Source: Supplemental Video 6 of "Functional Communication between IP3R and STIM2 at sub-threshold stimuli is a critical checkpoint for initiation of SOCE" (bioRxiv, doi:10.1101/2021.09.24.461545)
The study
The authors image STIM2, a protein of the endoplasmic reticulum (ER) membrane that senses calcium inside the ER, in living human HEK293 cells. They ask what controls its distribution near the plasma membrane in resting and stimulated cells, including any role of IP3 receptors, the calcium release channels of the ER.

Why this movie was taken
It is the wild-type case in a set comparing HEK293 cells with and without IP3 receptors. The cells express YFP-tagged STIM2 from the weak thymidine kinase promoter (label "Tk-S2"), to limit overexpression. Single panel, greyscale: white is YFP-STIM2. Imaging is by TIRF microscopy, which shows only fluorescence close to the coverslip. One frame every 10 s; the printed clock runs from 00:00 to 05:00. The label changes from "Basal" to "5µM FSK" (forskolin, which raises cAMP and activates protein kinase A). The legend gives forskolin from frame 7 (about 1 min) but also calls frames 1-12 basal, so the exact addition time is uncertain. No scale bar is shown.

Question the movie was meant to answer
Does forskolin alter the STIM2 signal near the plasma membrane of wild-type cells and, if so, how and when?

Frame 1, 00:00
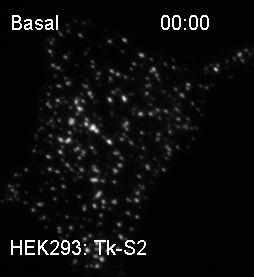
STIM2 is already gathered in clusters where the ER comes close to the plasma membrane, although this HEK293 cell has received no stimulus. Hundreds of discrete YFP-STIM2 puncta cover its footprint and extend into its processes, with little diffuse signal between them. A few are large or elongated, perhaps neighbouring clusters that are not resolved. TIRF shows only ER near the coverslip, so the dark gaps do not mean that STIM2 is absent deeper in the cell.

From other work, STIM2 senses calcium with an EF-hand in the ER lumen. Because its affinity is lower than STIM1's, even a small fall in stored calcium activates it. It then clusters, its basic C-terminal tail binds PIP2 in the plasma membrane, and it can gate Orai1 channels to refill the store. The resting puncta therefore probably reflect slight, perhaps local, calcium loss, to which IP3 receptors could contribute through ambient IP3. Weak expression makes an overexpression artefact less likely, without excluding it.

Forskolin will raise cAMP and activate PKA, which in other work phosphorylates IP3 receptors and makes them more sensitive to IP3. If that drains ER calcium here, STIM2 clusters should grow or multiply; PKA could also act on STIM2 itself. This single frame cannot show how stable the clusters are.

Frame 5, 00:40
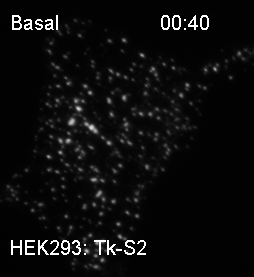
STIM2 holds its resting clusters in place over these 40 s, which answers the stability question left open by the first frame. Most puncta can be followed at the same site, including the large elongated group near the cell centre, so they are persistent assemblies rather than brief encounters between ER and plasma membrane. Tethering at ER-plasma membrane junctions, probably through STIM2's tail and PIP2, would explain this, although individual molecules could still be exchanging within each cluster.

The population is not frozen. A few clusters fade or spread, such as some just beyond the end of the central group, while a few others strengthen, including one in the cell body and two in the process. This probably reflects local remodelling of ER contacts or of STIM2 content. Several bright clusters dim slightly, which bleaching or focus drift could also cause. Without a cell-wide gain in clustering, this is the baseline against which to judge forskolin.

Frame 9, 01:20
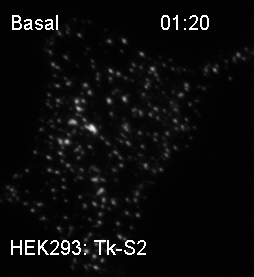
STIM2 is still being reshuffled among existing junctions rather than recruited across the cell. Most puncta keep their sites, with no general gain in number or brightness. The clearest change is in the large central group, where separate beads draw together stepwise into one compact, brighter assembly. Meanwhile, the punctum further along the same line dims steadily, and a few others fade or blur. Just beyond that line, where STIM2 had spread out earlier, distinct puncta have re-formed, so local loss of clustering can be reversed.

Neighbouring ER-plasma membrane contacts are probably fusing or sliding together, perhaps along a shared ER tubule. STIM2 could also be diffusing between them through the ER membrane, but the dimming punctum does not prove transfer.

The label still reads Basal. If forskolin did arrive near 01:00, STIM2 shows no cell-wide response after about 20 s, which could simply mean that cAMP and PKA have not yet acted.

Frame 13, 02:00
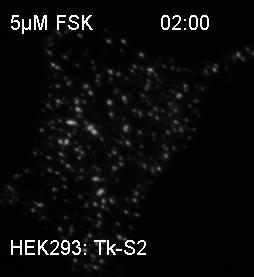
STIM2 keeps redistributing locally, still without the cell-wide gain in clustering expected if forskolin were activating it. The compact central assembly holds for about 10 s, then dims and loosens into two adjoining lobes by 02:00. This weakens my suggestion of fusion: the neighbouring contacts had probably only drawn close together, or STIM2 had accumulated between them for a time.

Other clusters change differently. A loose patch on the far side of the cell centre tightens into a brighter spot from about 01:40, while the cluster beside the central assembly lengthens. Several small puncta trailing from the assembly fade. Such opposing changes suggest local ER remodelling or STIM2 exchange more than a uniform signal. The modest general dimming could be bleaching or focus, with 01:50 slightly blurred.

The label now reads forskolin. If it arrived near 01:00, STIM2 has not responded strongly within a minute; if it has only just arrived, this interval is still baseline.

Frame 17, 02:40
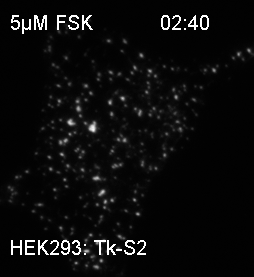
STIM2 abruptly changes its arrangement at some junctions between 02:20 and 02:30, after little change over the previous 20 s. The two central lobes become one compact, much brighter assembly with a small neighbour attached, still bright at 02:40. The neighbouring elongated cluster broadens, while the loose patch across the cell centre that had tightened earlier largely disappears. STIM2 is therefore being gained at some contacts and lost at others, probably through ER remodelling or exchange along the ER membrane.

Small isolated puncta stay about as narrow as before, so refocusing does not explain the step; a pause in recording could still make it look more sudden than it was.

The slow cell-wide loss of STIM2 signal, probably bleaching, also stops here. The total near the plasma membrane is lowest at 02:20, about a quarter below its starting level, and by 02:40 it is about 9% above that low, with gains in roughly two-thirds of the footprint. At the level of single clusters the picture is still mixed: as many dim as brighten, and they have not multiplied. This could be the first sign of a response to forskolin, but is too small to separate from local remodelling alone.

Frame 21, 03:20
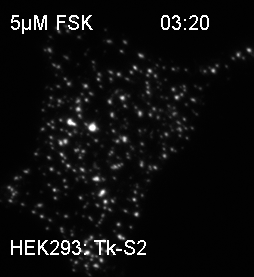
STIM2 now makes a clear cell-wide gain in clustering, extending the small upturn that followed 02:20. The signal rises in every 10 s step and steepens towards 03:00; by 03:20 it is about a third higher than at 02:40, has risen in every part of the footprint and has just passed its starting level. About 85% of existing clusters brighten, and small new ones appear in gaps between them, including a chain linking older clusters beside the cell centre. The large central assembly takes in its small neighbour and becomes round and brighter by 03:00; the broad cluster next to it brightens and consolidates by 03:20. Nearly all older puncta keep their sites, so STIM2 is being added to established junctions as well as gathered at new ones.

Bleaching would act the other way, and better focus cannot explain a rise in total signal while the puncta keep the same width. The delay fits forskolin acting through cAMP and PKA. In other work PKA phosphorylation does not itself open IP3 receptors but makes types 1 and 2 respond more to IP3, and cAMP can also sensitise them directly (PMC5471599). Ambient IP3 might then lower ER calcium, but calcium is not measured here, and PKA acting on STIM2 or on ER contacts would look similar.

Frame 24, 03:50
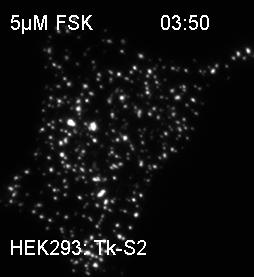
STIM2 goes on accumulating near the plasma membrane across almost the whole cell. The total is about a quarter higher at 03:50 than at 03:20, rising fastest up to 03:40 and a little more slowly afterwards, and about four in five clusters gain. The amounts differ widely between junctions, however. A faint punctum just beyond the large central assembly becomes compact and bright by 03:40 and stays so. One near the cell's side also rounds up and brightens, and an elongated cluster lower in the cell body lengthens into a bright rod. The central assembly changes from round to elongated, while its broad neighbour fills out. Elsewhere STIM2 disperses: one punctum dims and spreads, another stretches into two spots, and a once bright cluster separates into lobes.

Most sites persist, so a general drive to cluster is probably being shaped locally by ER calcium, PIP2 or the supply of STIM2 along the ER. More small puncta can be resolved by 03:50, although the slight blur at 03:30 and sharpness at 03:50 make their number uncertain. The continuing rise is compatible with ongoing cAMP-PKA signalling, but does not show whether IP3 receptors are involved.

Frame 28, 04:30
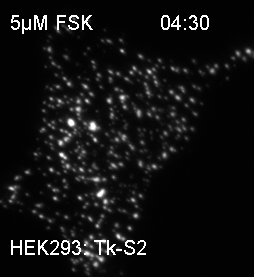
STIM2 is still accumulating, but the rise is now slowing towards a plateau. The total near the plasma membrane gains another eighth or so between 03:50 and 04:20, in about nine-tenths of the footprint, reaching about twice its low point at 02:20; it then barely changes by 04:30. Local exchange continues on top of this. The broad neighbour of the central assembly rounds up by 04:00. The central assembly itself gains a side lobe at 04:10 that is joined to it by 04:20, probably as adjoining contacts draw together or STIM2 accumulates between them. In contrast, a bright punctum toward the far side of the cell centre breaks into several dimmer spots by 04:10 and does not recover, while a loose patch nearer the upper cell body tightens into a punctum.

A slowing rise would fit STIM2 release and capture coming into balance while cAMP-PKA signalling persists, though neither was measured. At 04:30 nearly all puncta are blurred and stretched along the same diagonal, which indicates defocus or movement rather than ER remodelling. Their peaks dim but the total signal does not fall, so STIM2 has not left the membrane.

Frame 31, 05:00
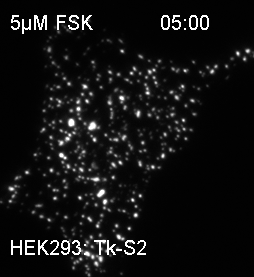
STIM2 holds its raised level to the end of the recording. Its total near the plasma membrane hardly changes from 04:30 to 05:00, at a little over twice the low of 02:20 and more than half again above the starting level, so the earlier climb has levelled off. Once focus returns at 04:50, most puncta reappear compact at their former sites, including the two large central assemblies and the rod lower in the cell body. Local remodelling continues: the central assembly extends toward one side by 05:00, and a punctum near the cell centre draws out into a short streak, probably as STIM2 redistributes along adjoining ER contacts. One loose patch stays diffuse, so not every site holds STIM2 tightly.

The defocus also serves as a test: it lowers and widens the puncta without lowering the total signal. Focus therefore cannot account for the doubling, although it affects how many small puncta can be counted. The faint signal between puncta roughly doubles too. Some is probably halo from brighter clusters, but ER or membrane settling closer to the coverslip could also contribute, although it would not explain why some clusters triple while others dim. The movie is compatible with a delayed, sustained STIM2 response to cAMP-PKA signalling, but cannot establish that forskolin caused it; testing IP3 receptor involvement needs the receptor-null cells.

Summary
STIM2, an ER calcium sensor, gathers where ER lies close to the plasma membrane; elsewhere, such sites let STIM2 bind PIP2 and gate Orai1 to refill the store. In this HEK293 cell it is already clustered at 00:00, before any stimulus. Most clusters keep their sites from one minute to the next, so resting junctions are persistent, but individual ones merge, split, strengthen or fade. Until 02:20 this exchange is local, while the total signal slowly falls by about a quarter, probably through bleaching. The forskolin label is present by 02:00. Between 02:20 and 02:30 some junctions rearrange abruptly and the decline stops. STIM2 then rises, modestly to 02:40, steeply across the cell from about 03:00, and levels off at about 04:20-04:30 at roughly twice its low point. Clusters brighten and small puncta appear between them. The level holds to 05:00; defocus at 04:30-04:40 only blurs it. Forskolin probably acts through cAMP and PKA, perhaps by sensitising IP3 receptors (PMC5471599) and lowering ER calcium locally, but none of these steps was measured.

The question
Largely answered for this cell. After forskolin, STIM2 near the plasma membrane increases: the signal roughly doubles from 02:20 to 05:00, existing clusters brighten, and resolvable puncta increase from about 200 to 290. Comparing 02:20 with 05:00 shows this best. The end level is about 1.6 times even the first frame, bleaching would act the other way, and the total does not follow focus. The rise begins about 30 s after the label change, or about 80-90 s after 01:00 if forskolin arrived then, and takes about two minutes. Some ER or membrane settling towards the coverslip cannot be excluded. One cell without a vehicle control cannot prove that forskolin caused it, and this movie alone cannot test IP3 receptors. In the companion recordings, cells lacking all IP3 receptors show the same early decline but only a late, small recovery to about the starting level by 05:10, whereas receptor-null cells given IP3R1 back double their signal from about 02:30, as here. This supports a role for IP3 receptors, with one recording each.

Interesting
1. STIM2 builds up unevenly. Two central assemblies and a rod lower in the cell become especially bright, while about half the puncta at 05:00 lie where none could be resolved at 02:20. Growing sites may have more PIP2, more ER contact or lower local ER calcium. The uneven growth is fairly certain, the cause a guess. Imaging STIM2 with a PIP2 probe, a contact-site marker and tagged IP3 receptors could separate these.

2. Not every site gains. Two puncta near the upper margin lose about a third or more of their peak brightness by 05:00 while most of the cell brightens; one has faded by 02:50, the other holds until about 04:30. ER may withdraw there, or the margin may lift from the coverslip. I am moderately sure of the loss; a membrane dye and an ER marker imaged together would test it.

3. Some STIM2 clusters lie in chains or streaks, and a loose patch below the cell centre stays diffuse at 05:00. Chains could follow ER tubules or microtubules; the patch could be ER too distant for tight binding. This is tentative. ER and microtubule labels, nocodazole and multi-angle TIRF would help.

